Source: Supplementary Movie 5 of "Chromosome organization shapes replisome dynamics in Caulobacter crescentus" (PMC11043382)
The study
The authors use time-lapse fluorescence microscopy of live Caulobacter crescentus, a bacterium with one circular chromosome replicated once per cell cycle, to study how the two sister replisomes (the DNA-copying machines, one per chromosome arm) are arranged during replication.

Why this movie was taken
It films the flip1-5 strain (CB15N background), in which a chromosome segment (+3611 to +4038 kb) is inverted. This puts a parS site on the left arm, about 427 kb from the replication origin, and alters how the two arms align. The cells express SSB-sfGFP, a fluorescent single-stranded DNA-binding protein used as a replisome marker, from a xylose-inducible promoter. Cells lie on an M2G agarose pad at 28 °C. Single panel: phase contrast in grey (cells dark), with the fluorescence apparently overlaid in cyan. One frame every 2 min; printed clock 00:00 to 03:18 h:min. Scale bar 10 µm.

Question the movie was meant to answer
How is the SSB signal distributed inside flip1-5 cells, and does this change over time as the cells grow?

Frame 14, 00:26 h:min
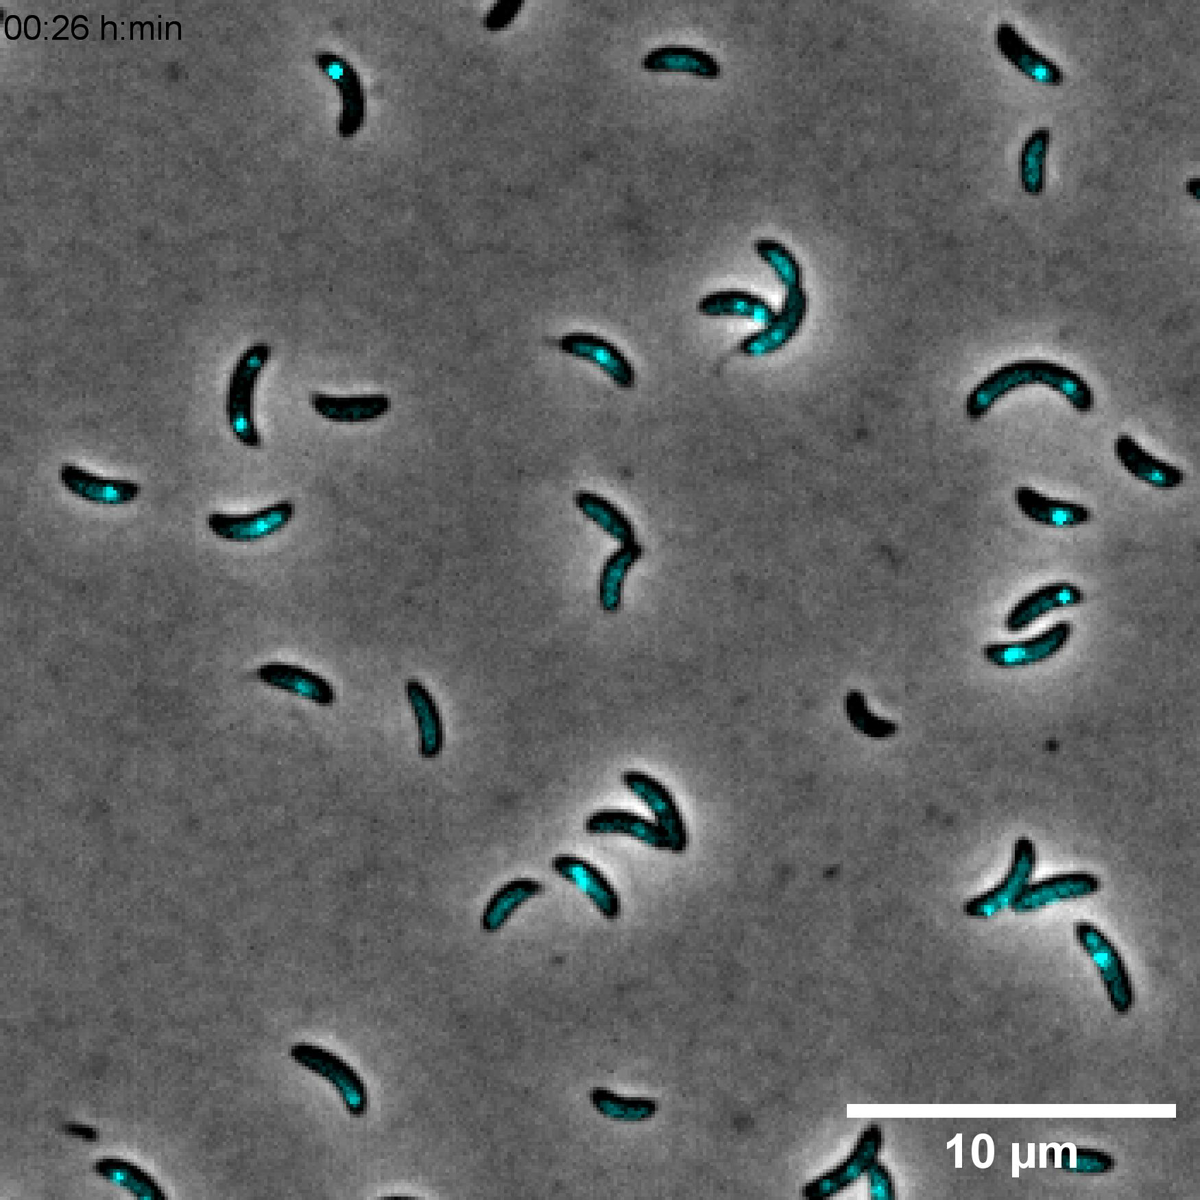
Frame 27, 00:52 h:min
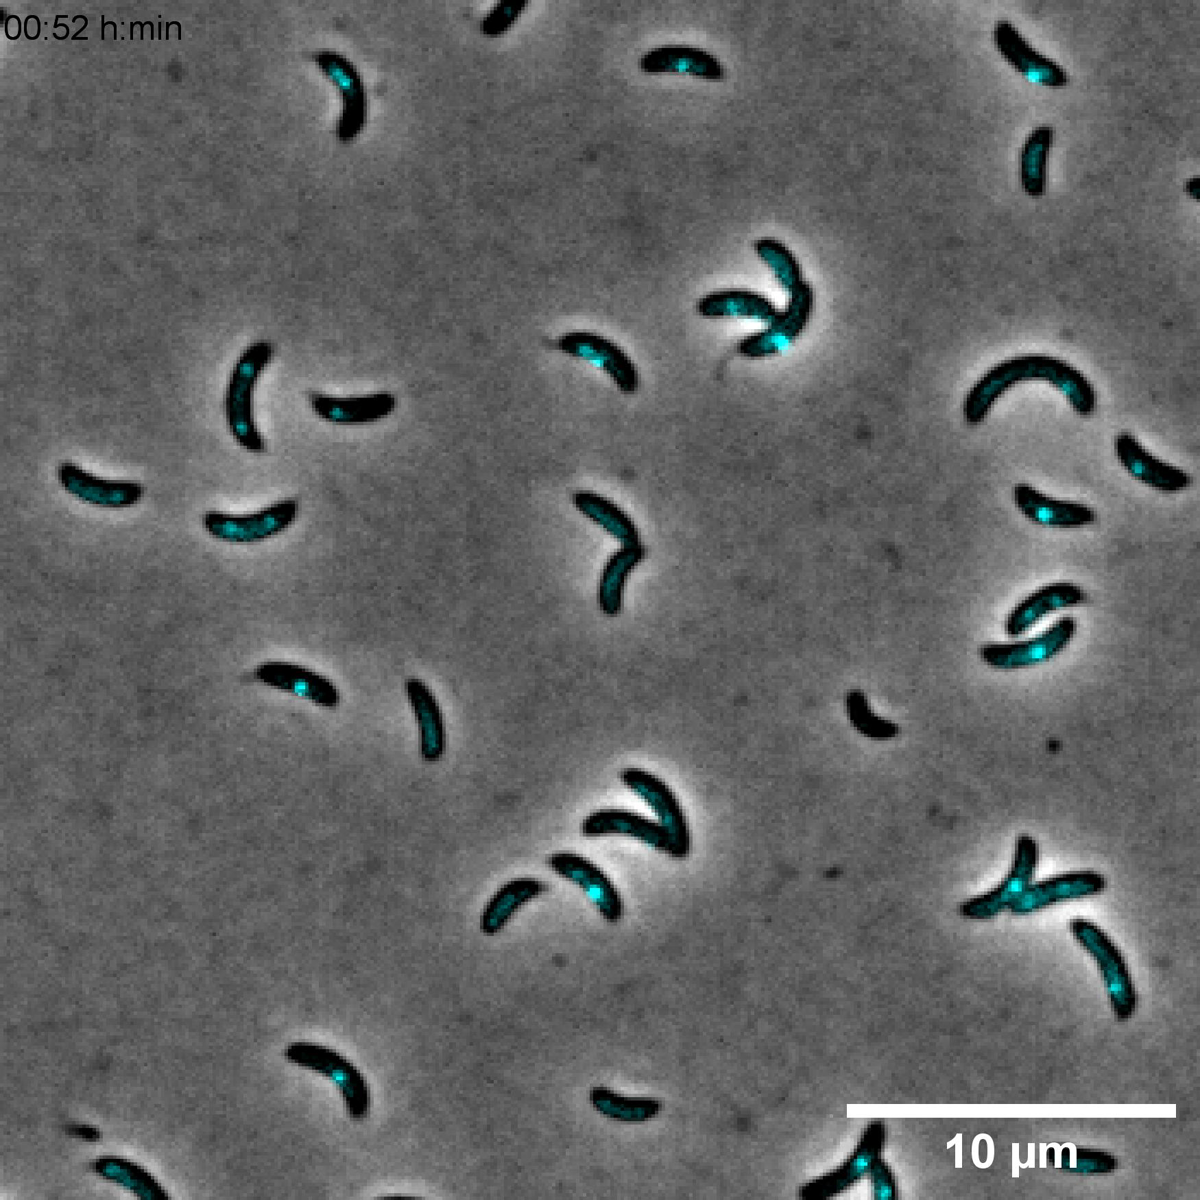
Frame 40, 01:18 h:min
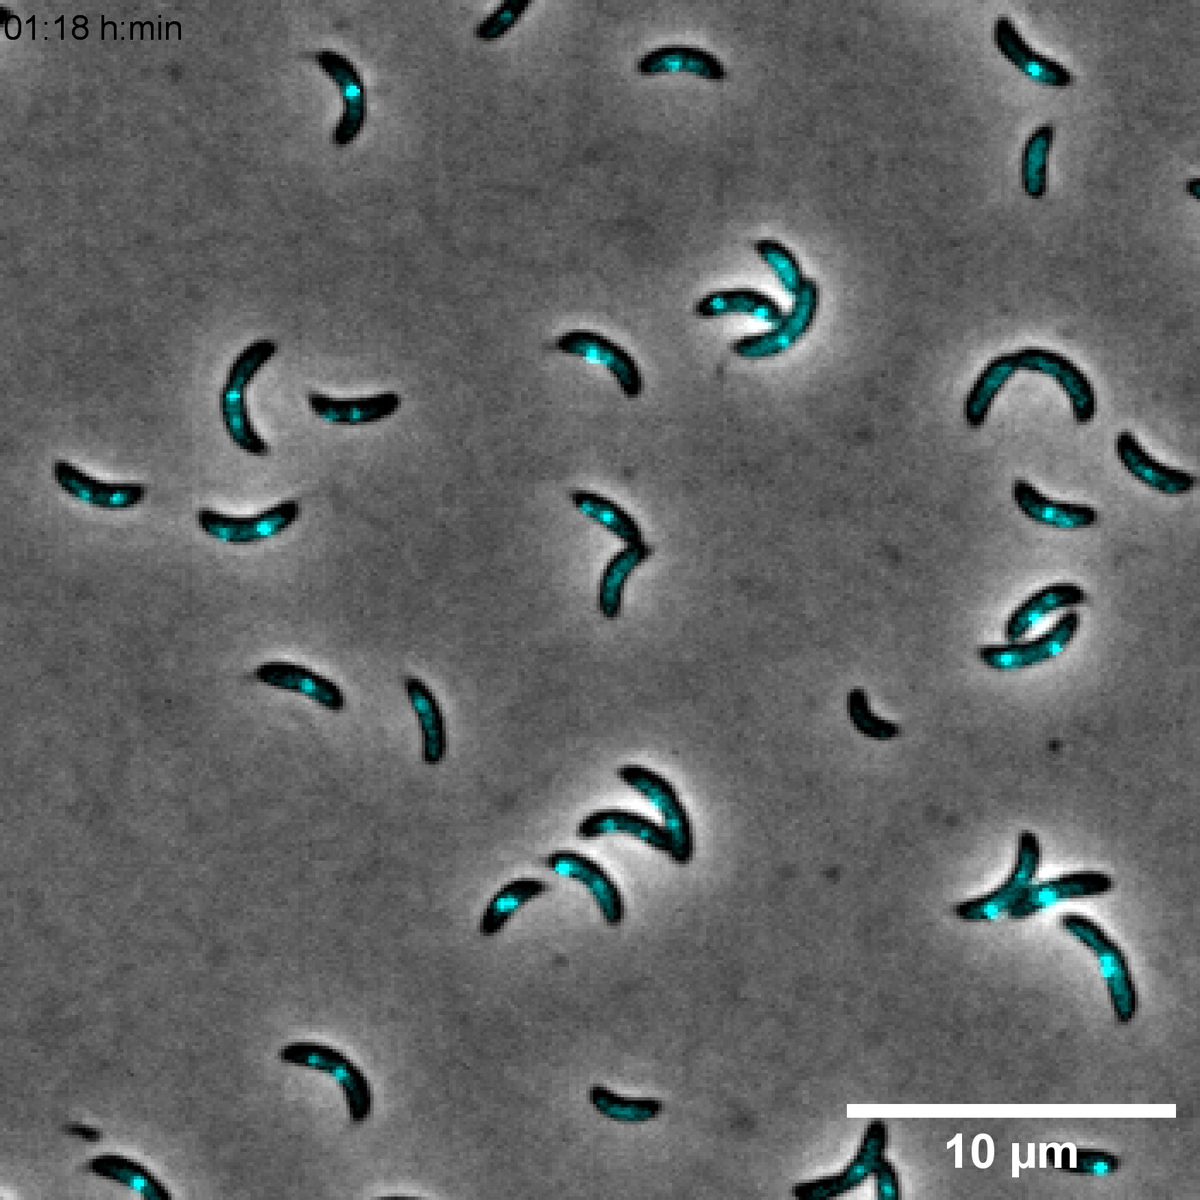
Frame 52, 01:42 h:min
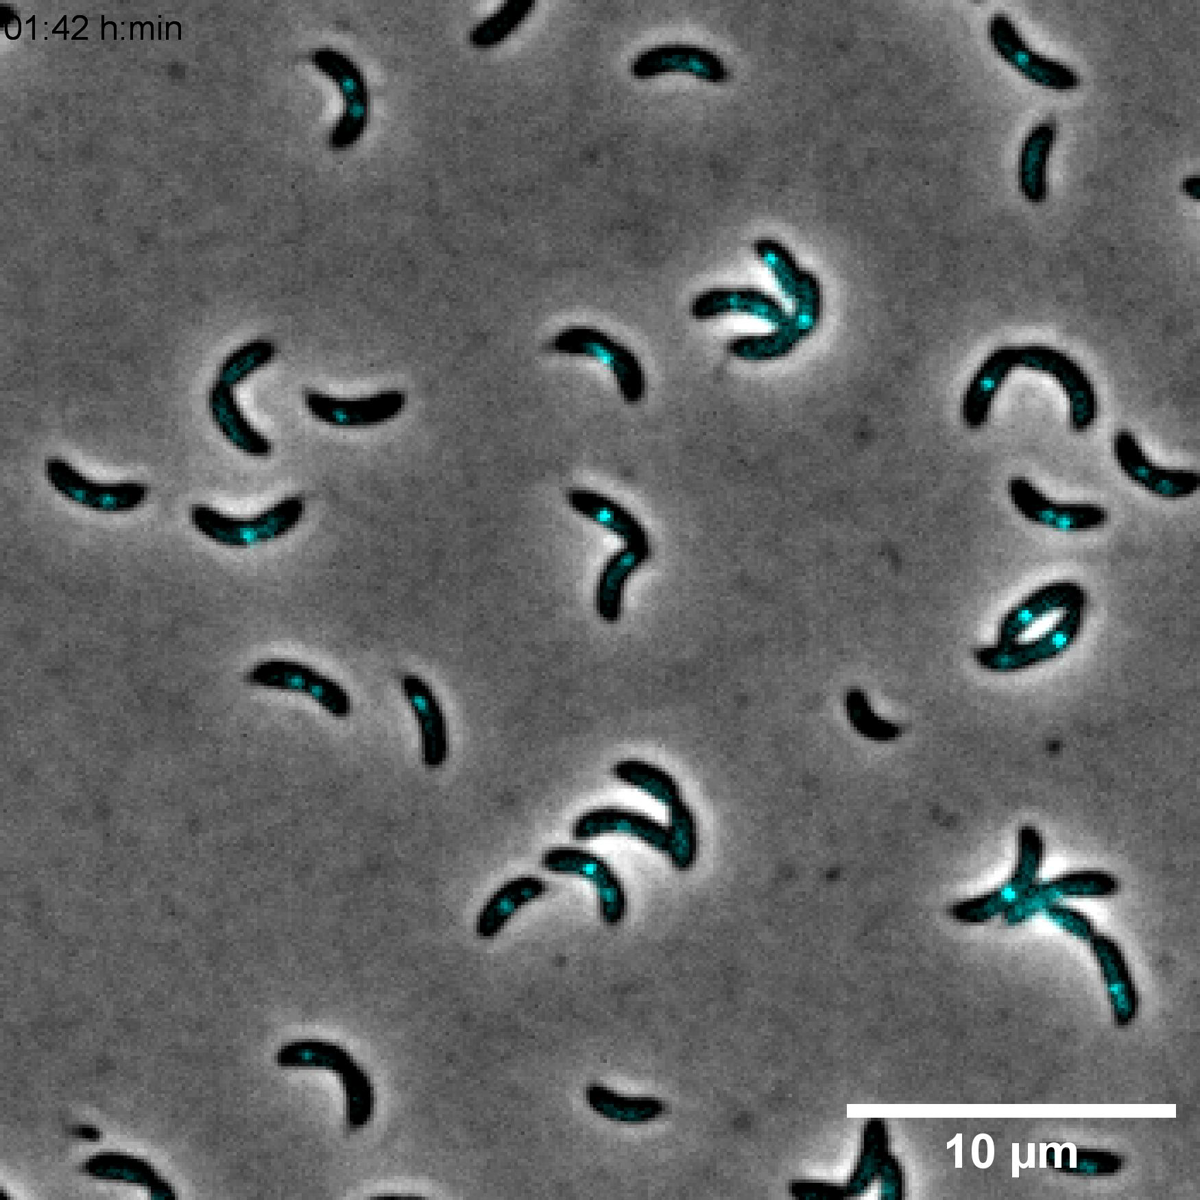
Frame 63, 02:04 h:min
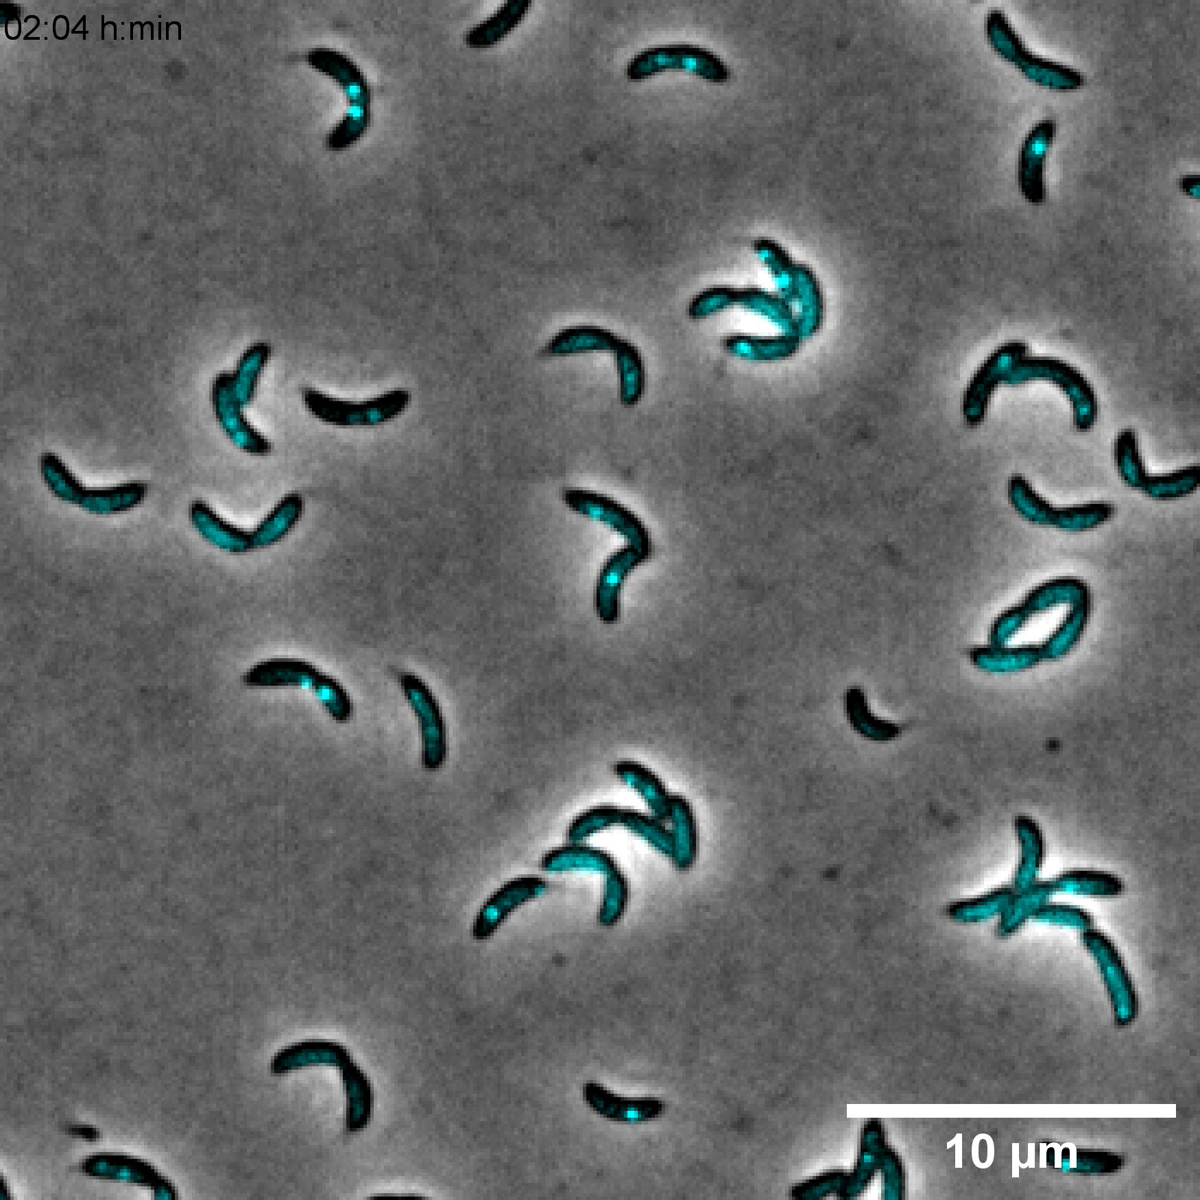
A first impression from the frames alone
Lasting separation opens late, about 34-44 min after the first focus, and closes only near termination, giving a testable signature of out-of-register forks. Seen: three cells keep a single or only briefly split focus for about 34-44 min before two spots persist (second spot about 00:46-00:48 after a focus by about 00:08; 02:14-02:16 after 01:40; about 02:40 after 01:58). In the two cells followed to the end this is roughly 37-39% of the replication period. In the end-to-end cell, two spots at 02:58 become one by 03:06 and none by 03:10. Inference: take arms zipped symmetrically about parS at 427 kb, a chromosome of about 4.04 Mb and equal fork speeds. The gap between forks along the zipped axis should then grow over the first 21% of replication, stay at about 854 kb, and shrink over the last 21%, where the right fork has passed the point opposite parS. The late closure fits. The opening is later than the predicted plateau and later than expected parS copying (about 19-25 min). Something may hold sister forks together early, or zipping of newly copied DNA from parS may take time. The brief doublet at 00:28 in the side-by-side cell shows that small early gaps can exist below reliable resolution.

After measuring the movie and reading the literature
Replication machines part late in rearranged-chromosome bacteria
In all eight fully filmed Caulobacter cells whose centromere-like site was moved away from the replication start, the two DNA-copying machines stayed close at first, drifted about a micrometre apart and mostly came back together shortly before copying ended, a time course the source paper already plots with another marker.

No test of cause is possible here: these movies carry no ParB or arm label, no second parS distance and no smc deletion of this strain. What follows is timing in a few cells.

Caulobacter copies its circular chromosome with two replisomes that normally sit together. In flip1-5 an inversion moves parS, where SMC loads and zips the arms, about 427 kb from the origin. The first reader described three cells whose SSB focus parted 34-44 min after it appeared and rejoined near termination, and proposed a signature of out-of-register forks.

Splitting is real. A lasting split appears in 8 of 8 complete and 9 of 10 incomplete flip1-5 cells, against 3 of 12 wild-type cells. The claimed interval does not hold: first lasting splits run from 6 to 42 min, with 3 of 8 inside 34-44 min, and the isolated cell already splits at 18 min. Opening is nevertheless gradual. Half-maximal separation comes after 10.5% of S in all 8 cells and after 21% in 7 of 8 by the strict spot ratio, but in only 4 of 8 by the loosest. Closing comes a median 5-9% of S before the end, with one cell at 29%. Uneven display scaling and optical blur may hide small early gaps.

The geometric reading is only partly supported. Gaps near 1 um are about the predicted size, and late closing fits. But opening is later than it predicts in 8 of 8 strict measurements, curve shapes cannot be told apart, Hi-C alignment in this strain reaches only 330-420 kb from parS, and split wild-type forks also rejoin at ter.

My leading guess, at about 40%, is that wide separation waits for the left fork to copy parS and for segregation to start. The paper's own plot has flip1-5 below wild type for the first ~15% of replication, and segregation is said to wait for parS. Against it, 3 of 8 cells start splitting at or before the expected parS time, more with looser ratios.

Most of this is in print. Fig. 4e plots two-focus DnaN frequency in flip1-5 as a rise, plateau and fall; the text reports SSB splitting in 94.9% of cells and merging at the division site; the review file shows 13 SSB kymographs of the strain. I could not view the full Supplementary Figs. 20-22. What remains is an unremarked early lag, awkward beside 'from nearly the onset of replication', and a testable link to parS copying.

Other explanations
1. Detection limit (about 25%): forks part early but under about 0.3 um, or with a dim second spot. FOR: early doublets, strong threshold dependence. AGAINST: the DnaN plot shows the same lag, although it shares the optical limit.
2. Pure geometry, arms zipped about parS, gap rising to 854 kb by 21%, flat, falling after 79% (about 20%). FOR: arithmetic correct; gaps of 0.83-1.14 um are near a rough linear-map estimate of 0.96-1.24 um; late closing fits. AGAINST: predicts half-opening at about 10% of S, later in 8 of 8 cells at ratio 0.5; trapezium, tent, half-sine and step fit about equally (SSE 90.3, 89.8, 87.6, 91.3-92.3; flat 100.5) and the half-sine wins 441 of 1000 resamplings, the trapezium 150; Hi-C alignment in flip1-5 reaches only about 330-420 kb from parS.
3. Cell growth makes room (about 10%): length rises only about 1.2-fold from S start to mid S in 7 cells; nucleoid not imaged.
4. Early sister-fork holding by SMC, or slow zipping of new DNA (about 5%): untested; delta-smc shows two DnaN foci earlier than flip1-5, but these may be dim remnants.
Late rejoining is not diagnostic: wild-type late-split forks also merge at ter.

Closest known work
- PMC11043382 (opened; the source, nearest): same strain, splitting, time course (Fig. 4e). Left over: gap-distance timing in 8 cells, and the unremarked early lag.
- PMC5583512 (opened, passages): made Flip 1-5; alignment re-centred on parS, SMC-dependent, about 330-420 kb. No replisomes.
- PMC5815017 (opened, passages): ParB permissive zone follows moved parS in Flip 1-5. No replisome timing.
- PMC10120649 (opened, passages): states segregation is delayed until parS is replicated. Not flip1-5.
- PMC2563096 (Toro 2008; tried, not available): lead only, not used as evidence.
- PMC2288635 (abstract only): E. coli sister replisomes separate after initiation and return to midcell near termination. Similar pattern, other organism.
- PMC5293282 (abstract only): replisomes stay proximal in other bacteria.

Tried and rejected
- First spot-detection script left no output; rewritten.
- Curve-shape fits do not discriminate with 8 cells.
- Low spot ratios (0.25-0.35) count noise near S start as a second spot in some cells; strict setting preferred, all reported.
- 10 incomplete flip1-5 cells: used for presence of splitting only, not for timing.
- Movies 1, 3, 4: inferno colouring breaks the cell mask; few tracks; boxes in Movie 4 gave 1 usable cell.
- Displaying the Supplementary Information images failed; Toro 2008 unavailable.

